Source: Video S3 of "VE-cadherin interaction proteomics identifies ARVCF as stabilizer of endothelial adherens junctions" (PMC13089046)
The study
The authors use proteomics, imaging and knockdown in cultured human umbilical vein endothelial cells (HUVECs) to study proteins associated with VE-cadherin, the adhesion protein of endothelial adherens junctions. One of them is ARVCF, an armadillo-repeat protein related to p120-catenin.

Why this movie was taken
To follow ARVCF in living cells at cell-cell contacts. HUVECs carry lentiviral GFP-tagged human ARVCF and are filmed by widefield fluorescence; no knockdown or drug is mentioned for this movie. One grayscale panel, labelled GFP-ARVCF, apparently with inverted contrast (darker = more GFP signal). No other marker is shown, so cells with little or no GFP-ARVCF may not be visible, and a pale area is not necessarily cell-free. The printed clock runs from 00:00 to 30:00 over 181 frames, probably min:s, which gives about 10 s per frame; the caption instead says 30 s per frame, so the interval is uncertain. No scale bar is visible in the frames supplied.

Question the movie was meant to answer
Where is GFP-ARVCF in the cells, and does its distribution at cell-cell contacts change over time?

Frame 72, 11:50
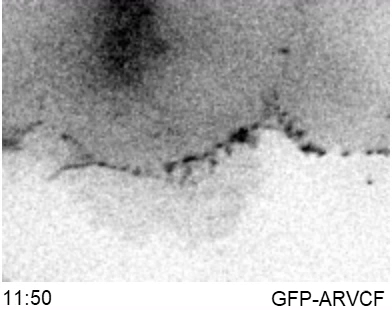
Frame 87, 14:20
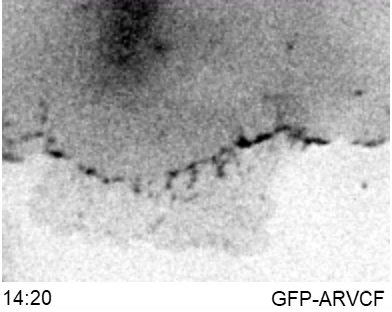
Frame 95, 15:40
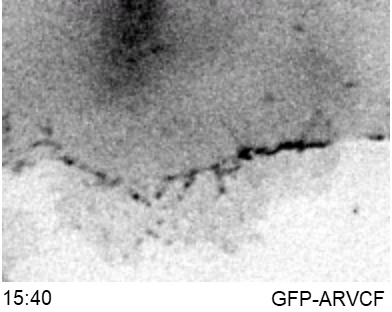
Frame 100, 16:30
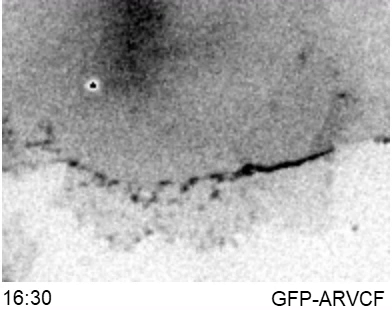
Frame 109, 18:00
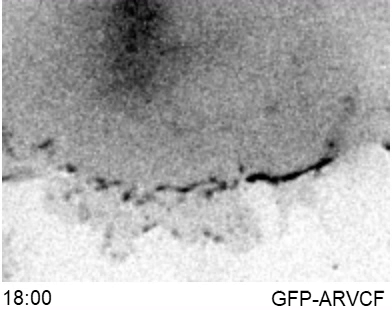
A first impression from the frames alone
The thick plaque is built from contacts on both sides of the notch, as if one cell takes over its neighbour's border. Seen: at frame 83 ARVCF lines both flanks of the notch, with the thin inward line at its apex. By frames 93-98 the two flanks are one flat plaque, and the inward line or band has moved to the plaque's far end. ARVCF that lay on the labelled neighbour's side of the apex therefore ends up on the first cell's side. Inference: the first cell's edge slides along the neighbour's contact with the third, unseen cell, and the meeting point of the three moves with it. This would be partner exchange at a junction without visible loss of ARVCF. It could also explain the unusual density, because tagged protein from two cells would be stacked. Notes 7-8 describe gathering by an overlap edge but not a change of owner.

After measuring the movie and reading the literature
A cell edge slides along its neighbour's border
In one event in one movie, the edge of a blood-vessel lining cell appears to slide about 10 micrometres along the border its neighbour had shared with a third cell, while dots of the junction protein ARVCF there fuse into one straight line.

The claim rests on one event at one notch in one movie. The test that would prove it, neighbouring cells in two colours with a membrane marker, cannot be run. The same brightness test on two further bands in this movie did not show a lasting change of owner, so the inference is supported in 1 of 3 bands.

What is seen: two cells carrying GFP-ARVCF lie above an unlabelled region, presumably a third cell. At frames 76-84 their lower border forms a notch lined by ARVCF dots on both flanks, with a thin line, presumably their mutual contact, running inward from the apex. By frames 94-99 the notch is one dense flat line and the inward line sits at its far end. A bright band travels with it from x~273 to 330 (3.9 px per frame, r 0.98), about 10 um by the Fig 5D bar. The first reader's observation is correct.

What is inferred: the band has the brightness expected of a thin lamella laid on the neighbour (predicted 130-140, measured 123-134), and the cytoplasm behind it settles near the left cell's level (mostly 109-117 against 106-110). The left cell's lamella under the border advances at the same time. I therefore favour a sliding three-cell point, at about 60%. Against it, the neighbour reference also rose to 97-99, the level at x 312-328 had declined to 94-95 by frame 118, and in the later band the swept sites returned to or below their former level. A transient overlap is the main rival.

The reader's second idea, that the line is dense because two cells' protein is stacked, is not supported. On the right flank, ARVCF above local cytoplasm changed by -5% to +19% across settings, but a fixed threshold gave a 58-100% rise, and saturation hides gains. The dot pattern decorrelated as the band passed, so intact hand-over is not shown. The whole line gained 15%, while the far border lost signal. Cause, mechanism and any role of ARVCF are untested.

S1 and S2 cannot test the event. The paper reports the punctate-to-continuous change and shows stills of this movie in Fig 5D, without takeover or quantification in the passages read; Figs 4 and 7 do not show it. Lamella-led endothelial junction movement, vertex sliding and overlap plaques are known. What remains is one HUVEC example of a known behaviour, with an open question about how much catenin a border keeps when a partner changes.

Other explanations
1) Left lamella passes over the neighbour and the neighbour stays or returns; overlap is transient (about 20%). For: waves 3 and partly 2 fall back later. Against: after wave 2 the level sits near the left cell's for about 15 frames.
2) Fold or thickened ridge moving over an unchanged contact (about 10%). For: no membrane marker. Against: additive brightness and a lower step ahead than behind.
3) The right flank already belonged to the left cell through earlier overlap (about 8%). For: wave 1 reached x~300. Against: x 304-328 stayed at the low level to frame 86.
4) Drift, focus or splice artefact (<2%). The flank's end at x~330 stays while the band moves.
For ARVCF on the stretch: same clusters retained versus rebuilt. Pattern loss favours remodelling; one colour cannot decide.

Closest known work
Nearest: PMC6119192 (opened, passages): endothelial junction-based lamellipodia; a new junction forms ahead and the old one is pulled forward and merges. Same: lamella-led junction movement. Differs: a two-cell interface in zebrafish.
PMC6037471 (opened, passages): vertices slide along cell peripheries in fly germband, total interface length conserved, E-cadherin stabilising vertices. Same: sliding three-cell point. Differs: epithelium, no lamella overlap.
PMC8887740 (opened, passages): model in which adhesions disconnect on the receding side and form with the advancing cell. Same: exchange of partner. Differs: theory.
PMC5738342 and PMC7815704 (opened, passages): JAIL overlap neighbours, form VE-cadherin plaques that cluster into the junction; small lateral JAIL allow relative movement. Differs: no owner change at a three-cell point in passages read.
PMC3946293 (opened, passages): trans-endocytosis of VE-cadherin, p120 and beta-catenin. Differs: vesicular uptake.
PMC8380458 (opened, passages): tricellular junction stability in endothelial intercalation.
Left as new: one HUVEC example of a sliding three-cell point viewed with ARVCF.

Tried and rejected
Stacking as the density source: no clear gain with local background (-5% to +19%), but +58-100% with a fixed threshold, so unsupported rather than excluded. Same clusters handed over: not shown; the 0.96-0.99 wide-window value reflects the fixed end. Conserved total: rejected, +15%. Owner change in waves 1 and 3: not shown. Bare-stretch crossing (wave 3) as a no-plaque control: unusable, ridge values erratic and rising after frame 154. S1 and S2: wrong labels. The fall at x 345-380 is unexplained; dots leaving the window is possible. The traced border lies 1.4-2 px off the ridge peak in the four epochs checked, a small constant offset.

